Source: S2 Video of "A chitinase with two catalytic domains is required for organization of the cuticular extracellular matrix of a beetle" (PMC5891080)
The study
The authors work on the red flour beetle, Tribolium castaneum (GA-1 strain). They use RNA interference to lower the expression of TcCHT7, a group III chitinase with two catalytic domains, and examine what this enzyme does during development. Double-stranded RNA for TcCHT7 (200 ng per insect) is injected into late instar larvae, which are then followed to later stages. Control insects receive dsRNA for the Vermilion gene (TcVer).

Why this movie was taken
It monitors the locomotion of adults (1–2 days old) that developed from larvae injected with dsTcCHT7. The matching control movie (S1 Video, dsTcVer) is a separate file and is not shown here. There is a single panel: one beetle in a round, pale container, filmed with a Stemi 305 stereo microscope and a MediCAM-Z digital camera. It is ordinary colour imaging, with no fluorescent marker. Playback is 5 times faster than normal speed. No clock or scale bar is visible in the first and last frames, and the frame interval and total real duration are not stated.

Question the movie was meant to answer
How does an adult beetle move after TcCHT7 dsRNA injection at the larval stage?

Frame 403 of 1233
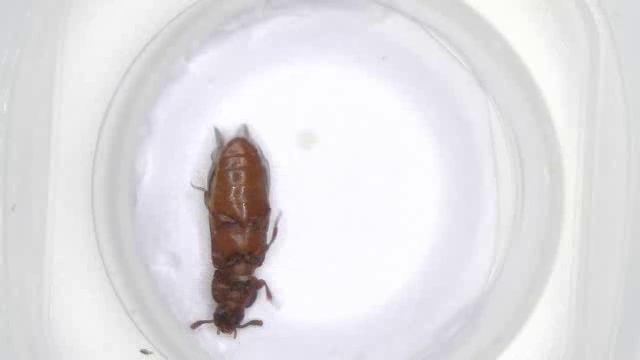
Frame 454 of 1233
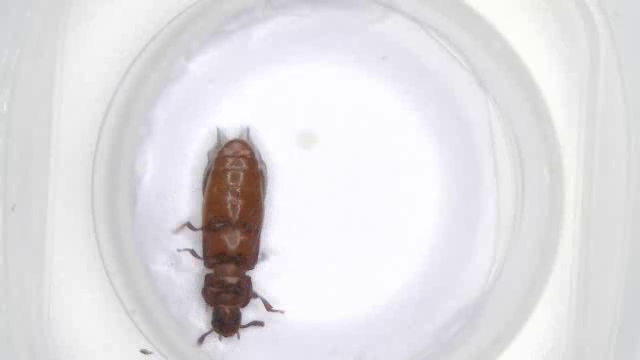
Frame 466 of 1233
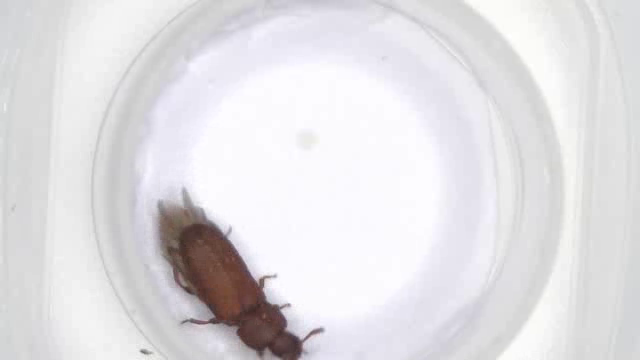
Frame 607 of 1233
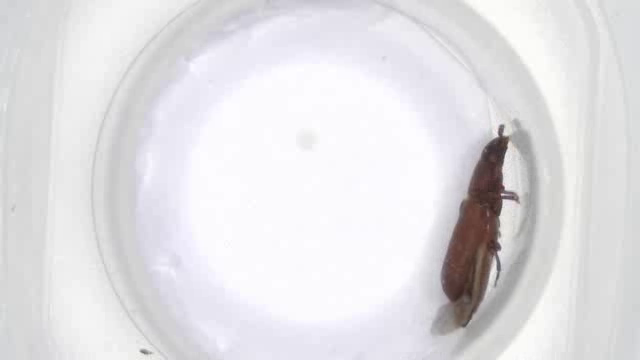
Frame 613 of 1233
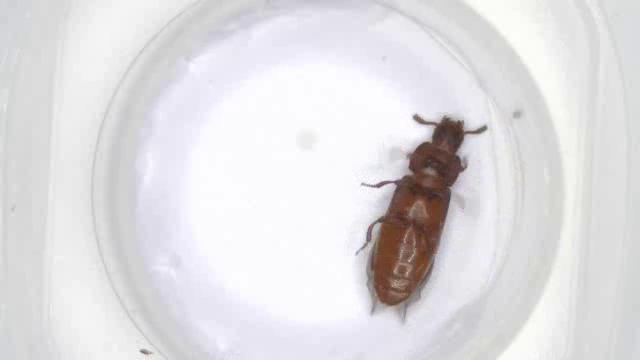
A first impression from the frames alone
Walking while upright is much better preserved than the ability to get up or stay up. The same beetle that lies overturned for most of the movie walks nearly two body lengths along the wall after its only righting, with its back to the camera and legs planted on both sides, then falls within six frames. Walking loads the legs downward in alternation. Righting and bracing against the wall need sideways force and tarsal hold. Inference: knockdown may spare basic stepping and impair postural stability or lateral grip, so 'cannot walk' and 'cannot stay upright' could be different defects. One walk in one animal is weak evidence.

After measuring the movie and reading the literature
Chitinase-depleted beetle walks but rarely rights itself
One flour beetle lacking the chitinase TcCHT7 moves along a wall at about control pace during its single spell upright but mostly lies on its back, which the authors already report; nothing here shows why.

What could not be tested comes first. There is one knockdown beetle with one upright bout, always beside the wall, and one control. Step alternation, open-floor walking and grip cannot be scored, and speeds and durations assume equal frame rates.

Within those limits the observation mostly holds. The knockdown beetle is on its back for about 87% of 411 frames (corrected by eye). It rights itself near frame 463, moves about 1.8 body lengths along the wall and is overturned again by 613. Its mean head speed in 487-607, 2.1 px per frame, lies within the 1.6-3.0 of four control stretches.

Several measurements go against the first description. The last part of the walk, 550-607, is slower than any control stretch measured. Legs show on both sides only at first; later those on the wall side dominate. The fall follows a slow roll of 20-30 frames toward the wall. An earlier attempt at 58-67 failed.

The control matters most. It falls from the same wall three times, twice onto its back, so a wall fall is not evidence of a knockdown defect: one fall in about 150 upright frames is compatible with three in about 1,850. Recovery is what differs. The control ended 2 of 2 overturned bouts within about 72-132 frames; the knockdown ended 1 of 3, after about 390 frames, and failed for more than 610 in the last.

Why is not shown. Legs are 23-25% shorter in S6 Fig, and a new measurement finds that, while overturned, this beetle's legs reach only 0.54-0.59 times as far past the body edge as the control's. That fits a geometric limit on hooking a surface. But leg cuticle is also 37% thinner (S7 Fig), the hindwings protrude, and posture or vigour could reduce reach. The proposed loss of lateral grip remains possible and unmeasured.

The source paper already states the split: locomotion unaffected, yet frequent toppling and difficult up-righting. The nearest other Tribolium work I opened reports loss of both walking and turning over (TcSOD6) or a stiff gait (TcCPAP3-B). What remains new is small: counts, the control's own falls, the slow roll and the reach ratio, one animal each. A useful next step is to score several adults on rough and smooth open floors and relate righting time to leg reach.

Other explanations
1. The fall at 610 is an ordinary wall fall and only recovery differs. For: 3 control falls in about 1,850 upright frames; at that rate 0.24 falls are expected in the knockdown's roughly 150, chance of at least one about 0.2 (inference). Against: counting the failed attempt at 61-67 makes two; authors report frequent toppling. About 40%.
2. Weak tarsal grip or sideways force (first reader). For: both knockdown failures are at the smooth wall. Against: the control also falls from it; no grip data. About 20% as main cause.
3. Hindwings, uncontracted abdomen or soft thin leg cuticle hinder rolling. For: checks. Untested. About 25% as main cause.
4. Walking is propped up by the wall and open-floor walking is not spared. For: all travel is beside the wall, wall-side legs dominate after 529, slow in 550-607. Against: good travel in 520-550; authors say locomotion unaffected. About 25%.
5. Splice or image artefact. Blur at 610 joins continuous views. Under 3%.

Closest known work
PMC5891080 (source, passages opened) is nearest and states the same split. Left over: counts from the two movies, control falls from the same wall, the slow roll before the fall, and reduced leg reach, in one animal per group.
PMC9046187 (passages opened): all 12 TcSOD6-knockdown beetles showed altered leg movement; such adults could not walk normally or turn over. Same species and behaviours; both lost rather than split.
PMC3504105 (passages opened): TcCPAP3-B knockdown gives a stiff, wobbly gait; walking itself is defective, righting not mentioned in the passages read.
PMC8315797 (abstract only): cockroach self-righting is strenuous and probabilistic; no gene knockdown.

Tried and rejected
Red-minus-blue mask lost the dark head in dorsal views; distances use a dark-pixel mask. The automatic overturned label misfiled some control views; falls were checked by eye, and a list of large jumps gave no fourth clear fall. The first leg-reach mask (ratio 0.20) missed thin legs and was rejected for a background-difference mask checked on overlays. My earlier wording that knockdown legs 'barely pass the body outline' was too strong. Leg-side counts include shadow. Searches linking short legs to righting in Tribolium found nothing closer (titles and abstracts of open papers only).

